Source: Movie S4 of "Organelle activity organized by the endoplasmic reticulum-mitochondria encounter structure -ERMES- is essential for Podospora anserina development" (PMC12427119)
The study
The authors examine organelles in living hyphae of this filamentous fungus, comparing wild type with a thermosensitive mutant of the ERMES protein MDM10 (mdm10-1) and strains lacking the ER-shaping protein YOP1.

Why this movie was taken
It shows the ER-shaping reticulon RTN1, tagged with GFP at its own locus, in a leading hypha, probably wild type at 27°C (the similar mdm10-1 movie, S5, cannot be fully excluded). Earlier work placed RTN1 in the peripheral ER, in apical ER domains (roughly the first 15 µm behind the tip), and at the Spitzenkörper, a body at the hyphal tip that organizes vesicle secretion. Top: GFP (green), confocal. Bottom: the same GFP over bright field. The tip points right. The printed clock runs from 0000 to 04:59, apparently min:s, over 467 frames. A scale bar is present, but its length is not stated for the movie (5 µm in the related figure).

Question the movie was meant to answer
Where is RTN1-GFP in the growing hypha, and how does its signal behave over time?

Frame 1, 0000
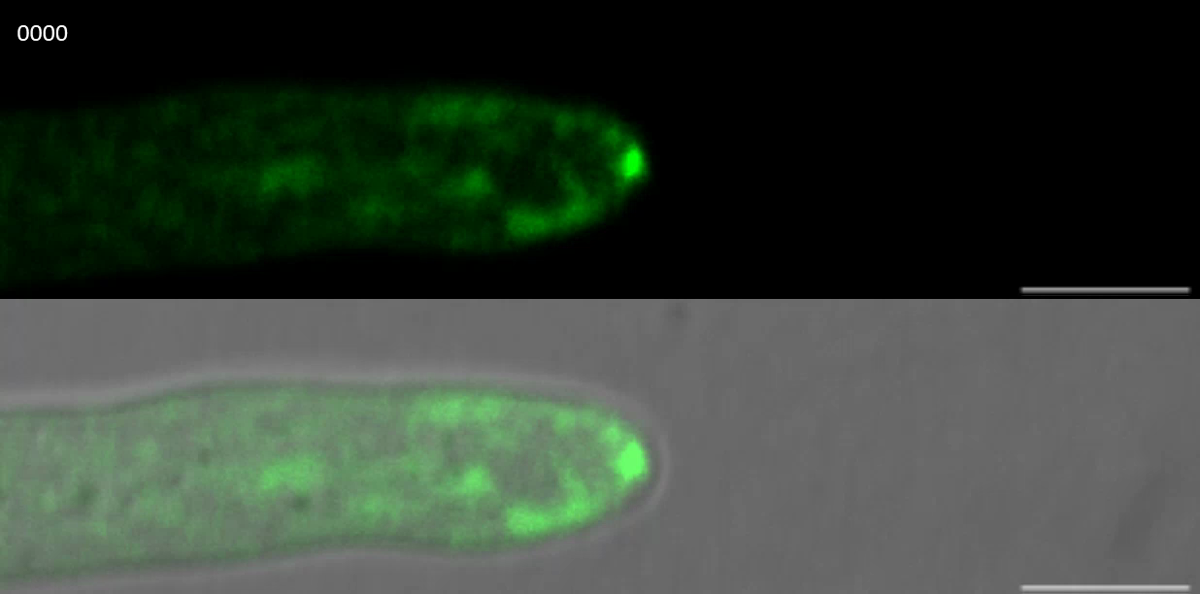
A leading hypha of *Podospora* extends only at its apex, where secretory vesicles deliver membrane and wall-building enzymes. The Spitzenkörper gathers these vesicles just behind the tip and directs their release, while the ER behind it makes much of the secreted protein and lipid. Reticulons such as RTN1 insert hairpins into the ER membrane and, in other organisms, stabilise tubules and sheet edges, so RTN1-GFP reports mainly curved, peripheral ER rather than all ER. The movie asks whether RTN1 keeps its place at the apex as the hypha grows, and how stable its domains are; it probably serves as the reference for strains lacking normal MDM10 or YOP1.

At the start, the hypha is strongly polarised, with a smooth, tapered apex. RTN1 is most concentrated in one compact spot at the extreme tip, where the Spitzenkörper is expected, though without a vesicle marker that identity rests on earlier work. Behind it, RTN1 forms irregular patches, some along the cortex of the apical dome and others deeper inside, consistent with apical ER domains. Farther back the signal becomes weaker and finely mottled, so RTN1 is graded toward the tip. The darker gaps between patches are probably occupied by other organelles or RTN1-poor cytoplasm. A single frame cannot yet show growth.

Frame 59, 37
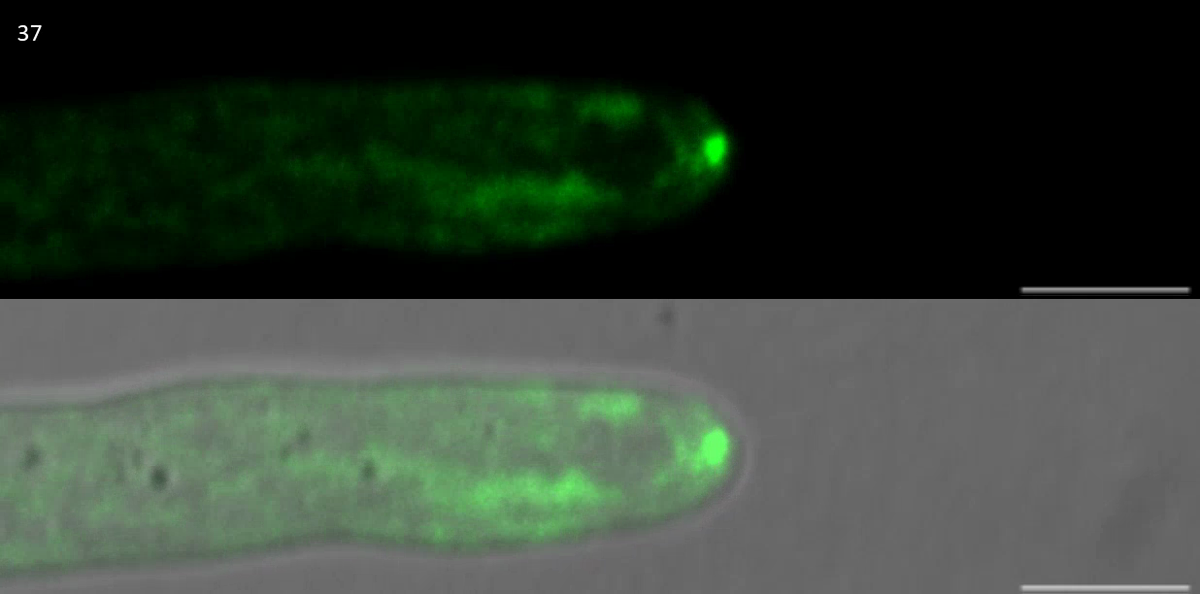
The hypha is elongating by tip growth. Its apex advances by about half a scale bar in 37 s (roughly 4 µm/min if the bar is 5 µm), while the flanks behind keep their outline. The apical RTN1 focus stays at the extreme tip throughout, so it travels with the growth site, as expected for material held at the Spitzenkörper. Constant recruitment or retention of RTN1-bearing membrane could maintain it; this movie cannot separate the two.

The RTN1 domains farther back are much less stable. The elongated patch along one flank holds its place for about 15 s, then shifts toward the tip by about 0.3 scale bar. From about 28 s it breaks up and reforms farther back, ending as a broader, deeper streak that the tip is leaving behind. On the opposite flank, a distinct patch gathers from 20–25 s. Such remodelling in both directions probably reflects ER moving and reshaping along the cytoskeleton, although membrane shifting through the focal plane could contribute. The RTN1-poor region behind the apex advances roughly with the tip, suggesting that apical organisation is continually rebuilt.

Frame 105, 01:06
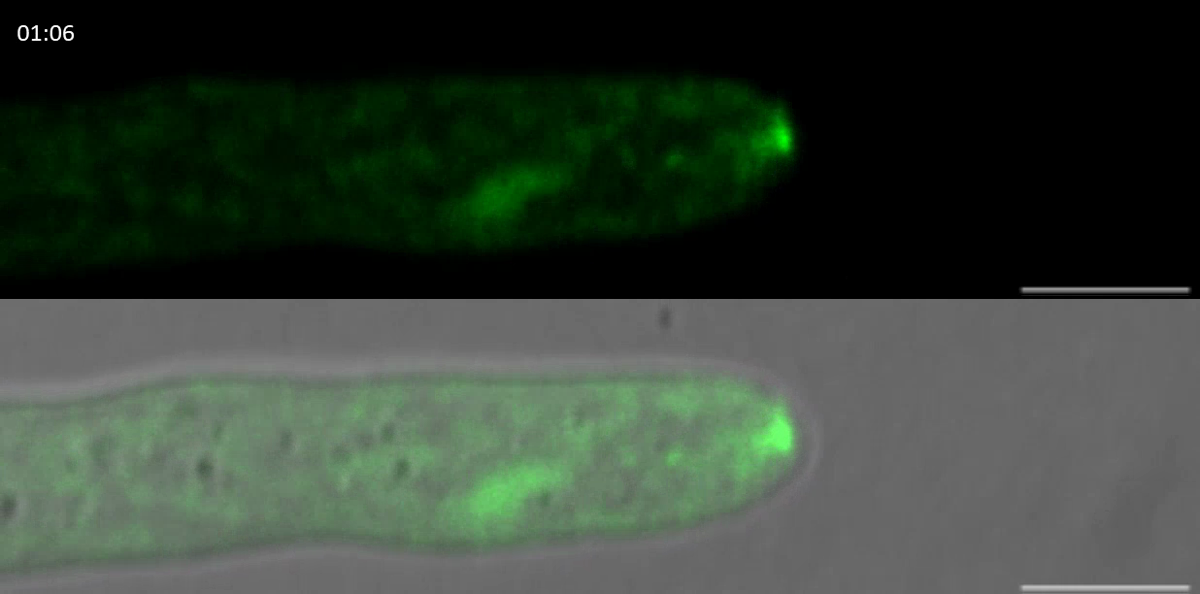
The hypha keeps growing at about its earlier speed, advancing roughly 0.4 scale bar in 29 s (about 4 µm/min if the bar is 5 µm), while RTN1-rich ER behind the apex reorganises without disturbing that growth. From 37 to 40 s a short branched strand of RTN1 runs back from the apical focus. By 42 s it has become a separate small patch, and a strand joins the focus again at about 46 s, so apical ER appears to touch the presumed Spitzenkörper briefly. By 01:06 the focus trails a ragged wedge of signal backward, perhaps a loosening of RTN1-bearing membrane around the Spitzenkörper or a slight focal shift.

The patch on one flank stretches inward, then disperses by about 57 s. The long streak opposite it contracts into a compact body by 52–57 s, then becomes oblique and stretches again. It stays nearly in place while the tip draws away, so it is not carried with the Spitzenkörper; ER bundling or cytoskeletal attachment could explain this. Fine mottling now fills the RTN1-poor region behind the apex, so that region is transient, not the continually rebuilt feature I suggested earlier.

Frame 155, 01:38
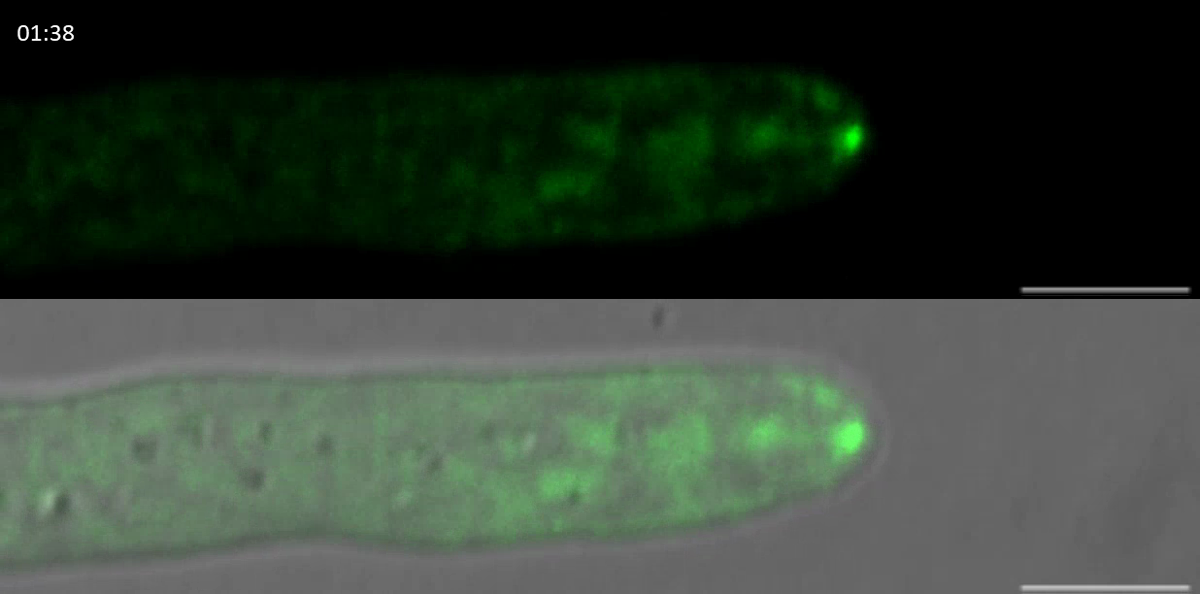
The hypha keeps extending at its earlier pace (about 0.45 scale bar in 32 s, roughly 4 µm/min if the bar is 5 µm) while RTN1-bearing ER separates from the apical focus. The ragged wedge condenses by 01:10 into a bright patch just behind the focus, joined to it by a thin neck. The neck breaks by about 01:13, re-forms for a moment at 01:17 and breaks again. The patch keeps pace with the tip meanwhile, so this ER is probably drawn forward, perhaps through its intermittent contact with the presumed Spitzenkörper. After that, several small patches with dark gaps keep changing shape and number behind the focus.

The long streak farther back weakens and breaks up from about 01:17 while drifting forward by about 0.3 scale bar, more slowly than the tip. Dark granules around it advance unequally, from almost nothing to about 0.25 scale bar, while the lateral wall slides back very slightly. Cytoplasmic flow may therefore carry the streak, which weakens my earlier suggestion of attachment, but the granules show no uniform flow. By 01:38 broader, softer patches lie mostly along the hyphal axis, through ER redistribution or a focal shift.

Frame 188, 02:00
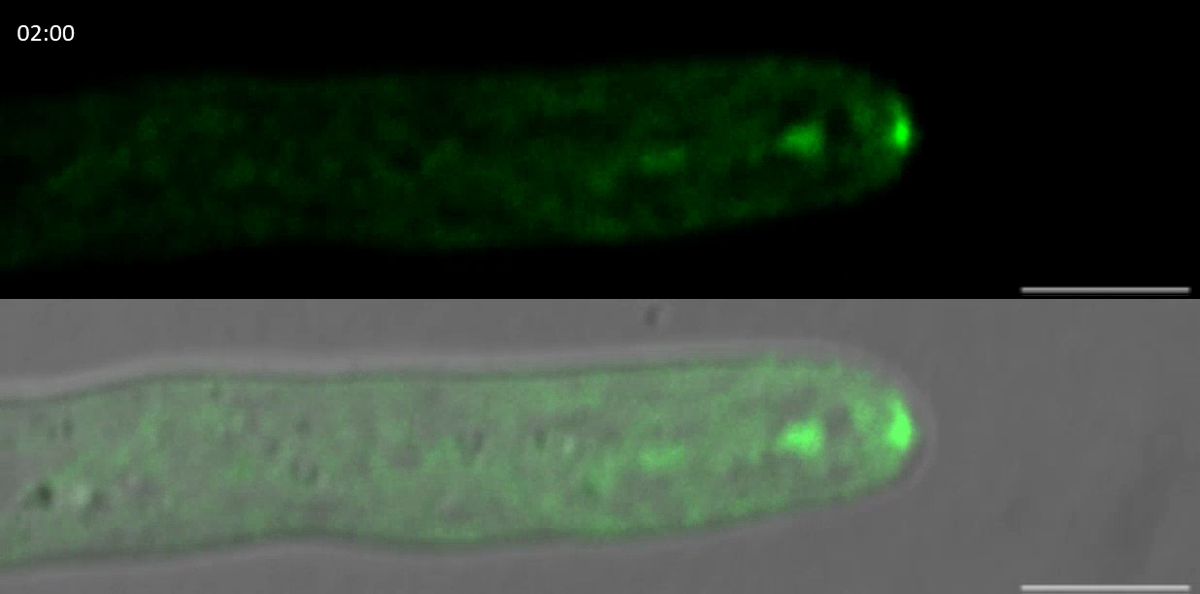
The hypha keeps growing at about the same pace (roughly 0.3 scale bar in 22 s, about 4 µm/min if the bar is 5 µm), while RTN1-bearing ER behind the tip passes quickly through several shapes. The broad axial patches fade, and by 01:45 a thin RTN1 strand again runs back from the apical focus along the hyphal axis. By 01:49 it has separated from the focus, with the remnant of an older axial patch as a bead behind it; it then thickens and shortens into the compact patch seen at 02:00. That patch hardly advances as the tip moves away, so this ER is left behind rather than drawn forward, unlike the patches I described before.

The strand could be a tubule or small bundle aligned on the cytoskeleton, briefly linking apical ER with the presumed Spitzenkörper, although ER passing through the focal plane could look similar. The focus dims by about a fifth from 01:47 to 01:56, as the strand parts, and recovers by 02:00. Some RTN1 membrane may leave with the strand, though a focal shift would also dim it. An arc of RTN1 also lines one side of the dome around 01:53, then disperses. The focus persists throughout, flattening somewhat against the apex, so its upkeep does not depend on stable domains behind it.

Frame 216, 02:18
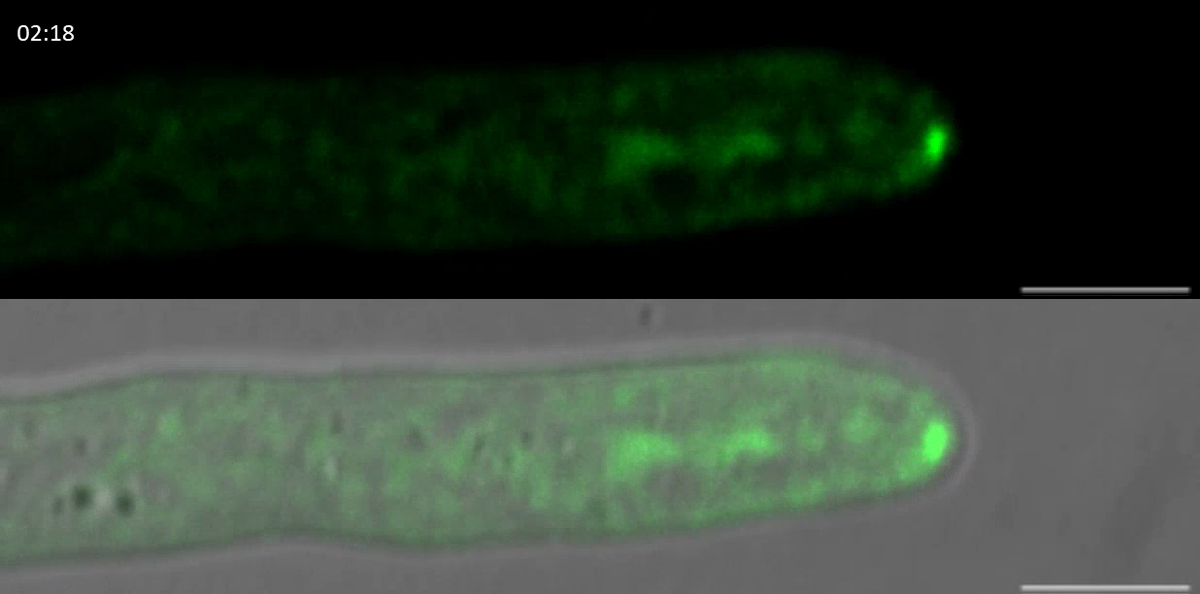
The ER behind the apex now moves independently of growth. The hypha extends as before (about 0.25 scale bar in 18 s), and the RTN1 focus stays at its tip. At 02:03 the compact patch arches toward the apex, and a separate curved RTN1 piece lies near the focus, both bordering a rounded RTN1-poor space, perhaps an organelle. The curved piece shrinks to a small spot by 02:09.

The patch then shifts backward by about 0.3 scale bar, mostly between 02:05 and 02:12, while dark granules farther back drift forward. It is therefore not simply left behind, as I said earlier, and bulk flow cannot explain it; motor-driven ER movement or RTN1 redistribution within a continuous network probably does. A rear patch strengthens nearly in place, so the two end up almost aligned along the axis.

From 02:12 RTN1 also lines one flank. The focus elongates toward that side at 02:12–02:15, is compact for a moment at 02:16, and extends toward it again by 02:18.

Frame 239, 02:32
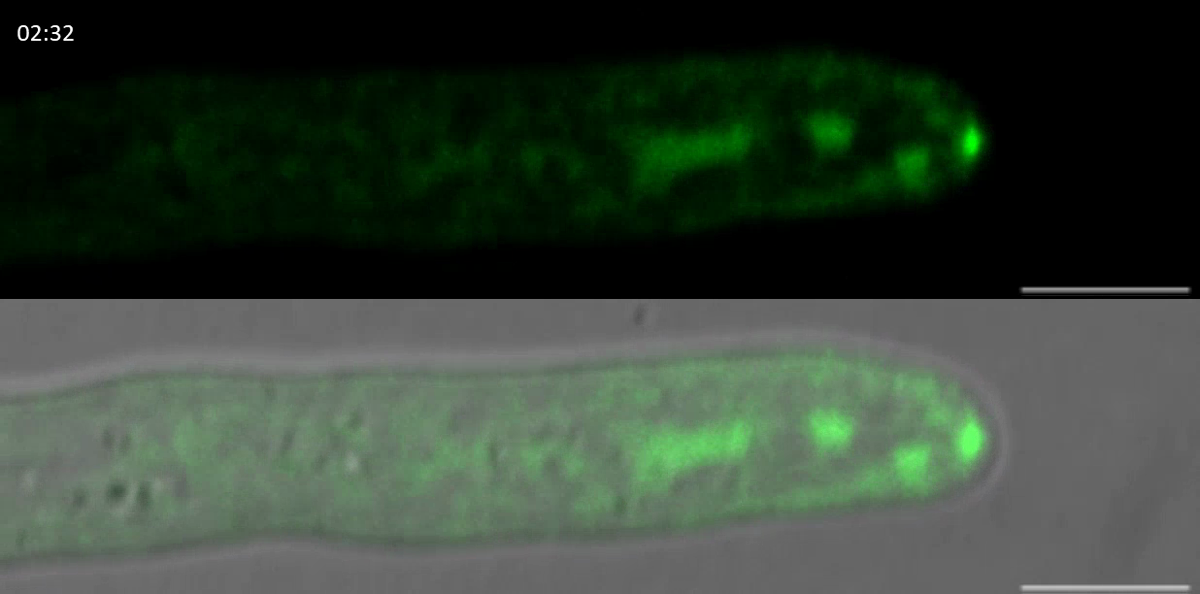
RTN1-bearing ER behind the apex is gathering into fewer, denser domains while the hypha grows on unchanged (about 0.2 scale bar in 14 s). The two aligned axial patches join by 02:23 and consolidate into a short bar that stays nearly in place. Dark granules well behind it drift forward at up to about the tip's pace, but those nearest the bar move much less. The bar may therefore be held by some link, or may simply lie where the cytoplasm flows slowly.

Nearer the apex, branched RTN1 strands border a rounded RTN1-poor space at 02:20. By 02:27 they have given way to two compact bodies, one axial and one close to a flank. The axial body then shifts backward slightly while the flank body moves forward with the tip. Such opposite motion favours local, probably cytoskeleton-based ER movement over bulk flow. The cytoplasm between domains darkens as they brighten, consistent with RTN1 membrane condensing, although a focal shift could contribute. The apical focus stays compact and separate.

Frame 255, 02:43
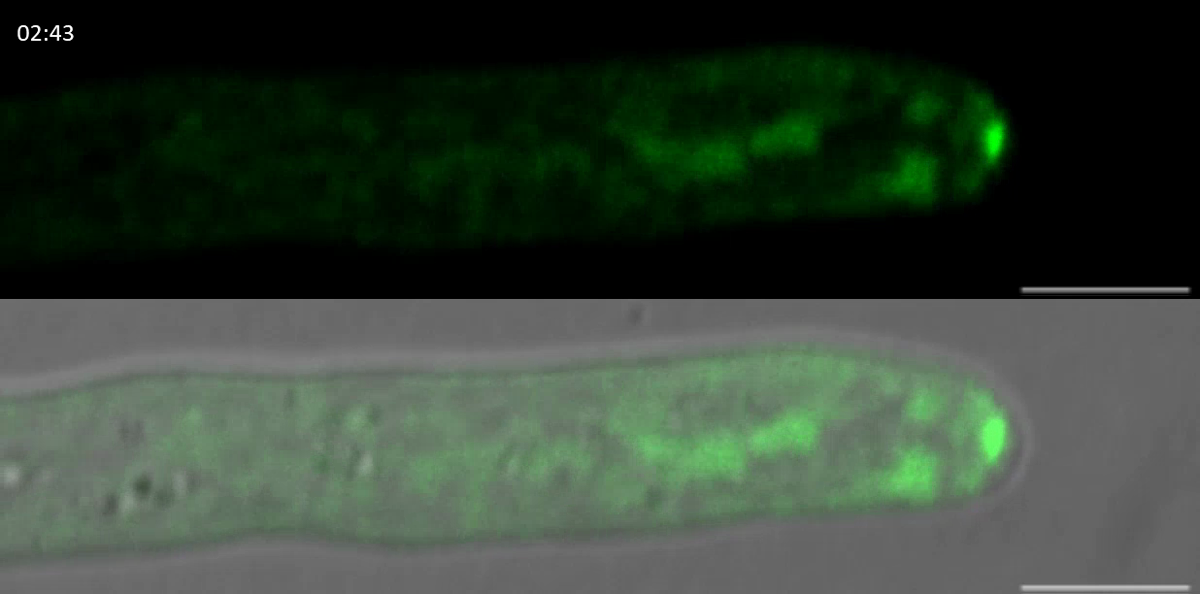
An RTN1-rich ER body is moving away from the growing tip to meet the bar behind it, against the cytoplasmic flow. The hypha extends unchanged (about 0.14 scale bar in 11 s) and dark granules drift forward with it, yet the axial body retreats steadily by about 0.25 scale bar. It stretches toward the bar from about 02:41 and almost touches it by 02:43, while the bar stays nearly in place. The steady motion of an intact body favours active transport or tension in a connecting ER tubule over random RTN1 redistribution. No such tubule is resolved, and contact does not prove membrane fusion.

The flank body also holds its position as the tip pulls ahead, so its earlier forward movement was not a lasting link to the apex. Opposite it, loose RTN1 strands give way to a small patch. The apical focus persists, widening slightly along the dome by 02:43, so tip RTN1 is again maintained independently of these domains.

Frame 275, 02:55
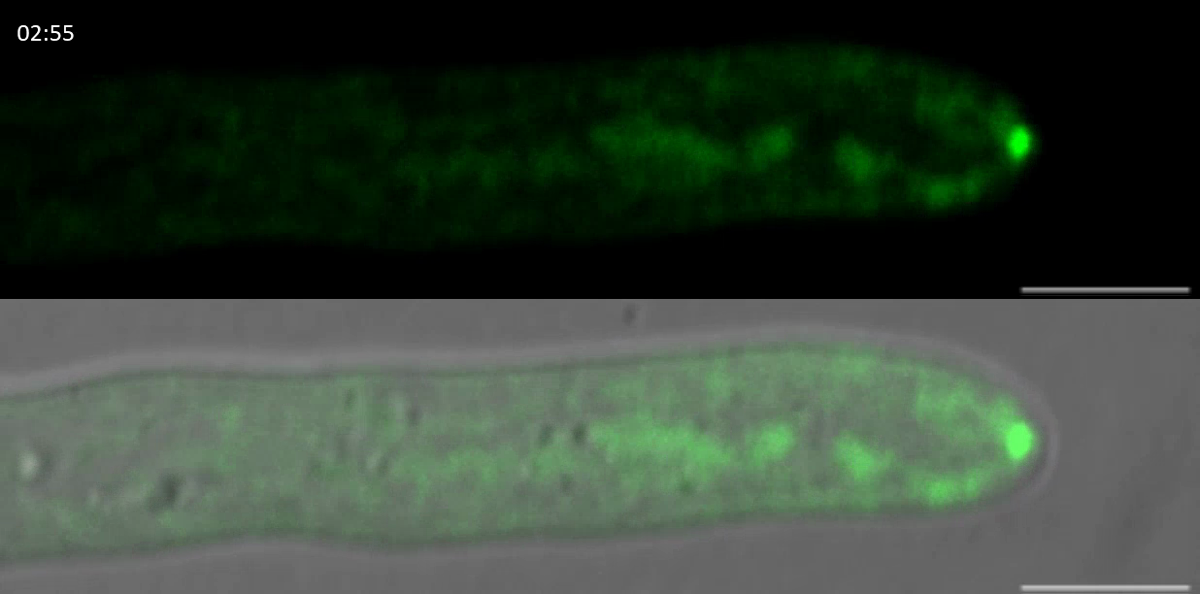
The RTN1-rich ER behind the apex joins fully and then narrows again, so these domains change their connection within seconds. The retreating axial body and the bar form one continuous wavy band by 02:45–02:47. By 02:51 the body has rounded up and the neck between them has thinned, but a dim bridge about half as bright as the body stays visible to 02:55. Their meeting was therefore not a full merger, nor did they clearly come apart; a continuous ER strand poor in RTN1 would look like this.

The flank body splits more completely. It stretches into a bent strand by 02:47, and by 02:54 one part lies about 0.3 scale bar farther back and nearer the axis, while another remains along the flank toward the tip. Pulling at the rear, probably along the cytoskeleton, would fit this, since most dark granules still drift forward, though slowly; RTN1 redistribution is also possible.

By 02:55 RTN1 lines both sides of the dome around an RTN1-poor core. Growth is unchanged (about 0.15 scale bar in 12 s), and the apical focus tightens again, so its widening was brief.

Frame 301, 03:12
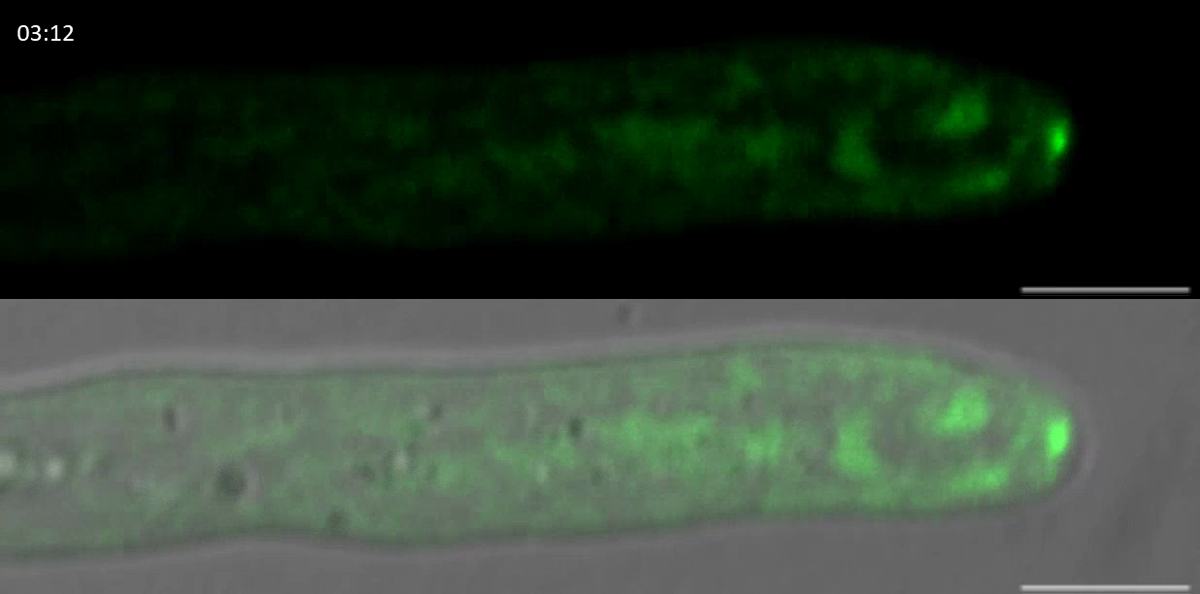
RTN1-bearing ER near the apex now forms a loose cage around an elongated RTN1-poor space. The rear piece left by the split extends across the hyphal axis between 03:01 and 03:06, then stays nearly in place as a thick, curved strand. Ahead of it, the flank body advances about as fast as the tip, and diffuse RTN1 opposite condenses into a compact patch by 03:12. The space lengthens as its front and rear borders separate. It may hold an organelle or secretory vesicles that exclude ER, but neither is labelled.

Farther back, the axial bar and its neighbour fade and blur without advancing, suggesting dispersal or loss of focus. One dark granule moves about 0.4 scale bar forward while the tip grows about 0.23; others move less. The granules are therefore not a uniform tracer of bulk flow, as I had assumed, and some are probably motor-driven.

The apical focus flattens along the dome with a short tail to one side, yet growth continues unchanged.

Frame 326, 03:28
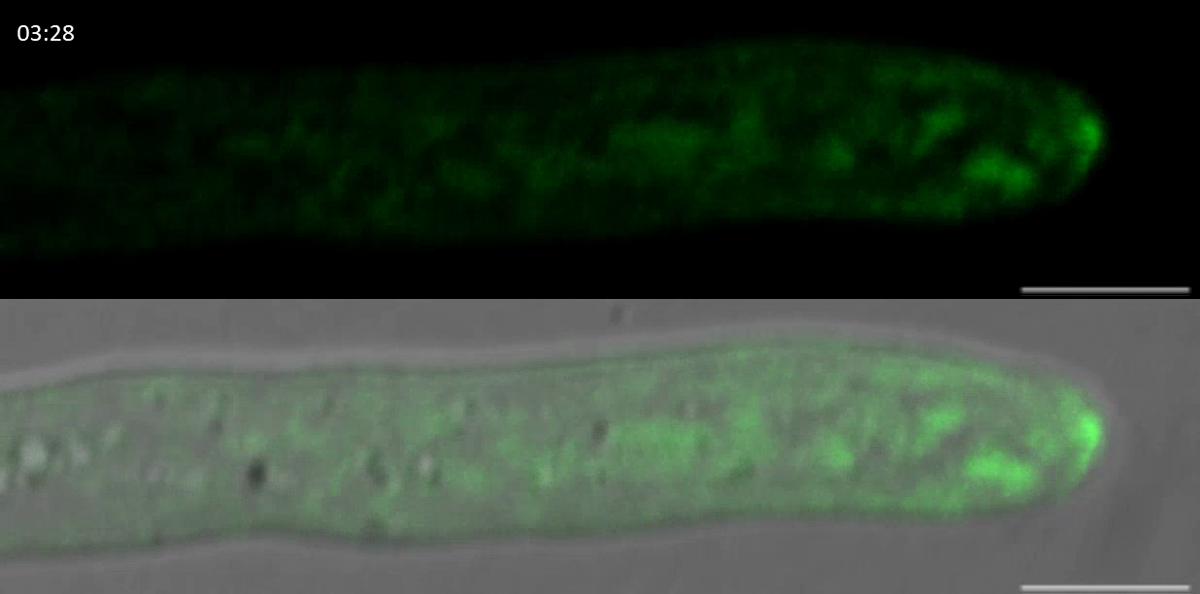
The cage of RTN1-bearing ER comes apart as its pieces reshape separately, so the elongated RTN1-poor space was another short-lived arrangement. Its rear strand fades and shrinks to a small patch that slips slightly backward. The patch that had condensed opposite the flank body stretches into an oblique strand by 03:17, shortens again, and falls behind the tip. The flank body itself, by contrast, thickens by 03:23 into the strongest subapical domain, shifting slightly forward and inward. RTN1 is probably being redistributed among reshaping membranes, with some contribution from focal shifts.

The broad axial patch farther back stays in place, so it had not dispersed as I suggested. Dark granules behind it move about 0.1–0.2 scale bar forward, while those beside it hardly advance; the patch may be tethered, or may lie where flow is slow.

The apical focus loses over a third of its brightness between 03:17 and 03:28, and from 03:23 it spreads into a crescent along the dome. The tip nevertheless advances about 0.2 scale bar in 16 s as before. Growth therefore does not visibly depend on the focus staying compact and bright, at least over seconds.

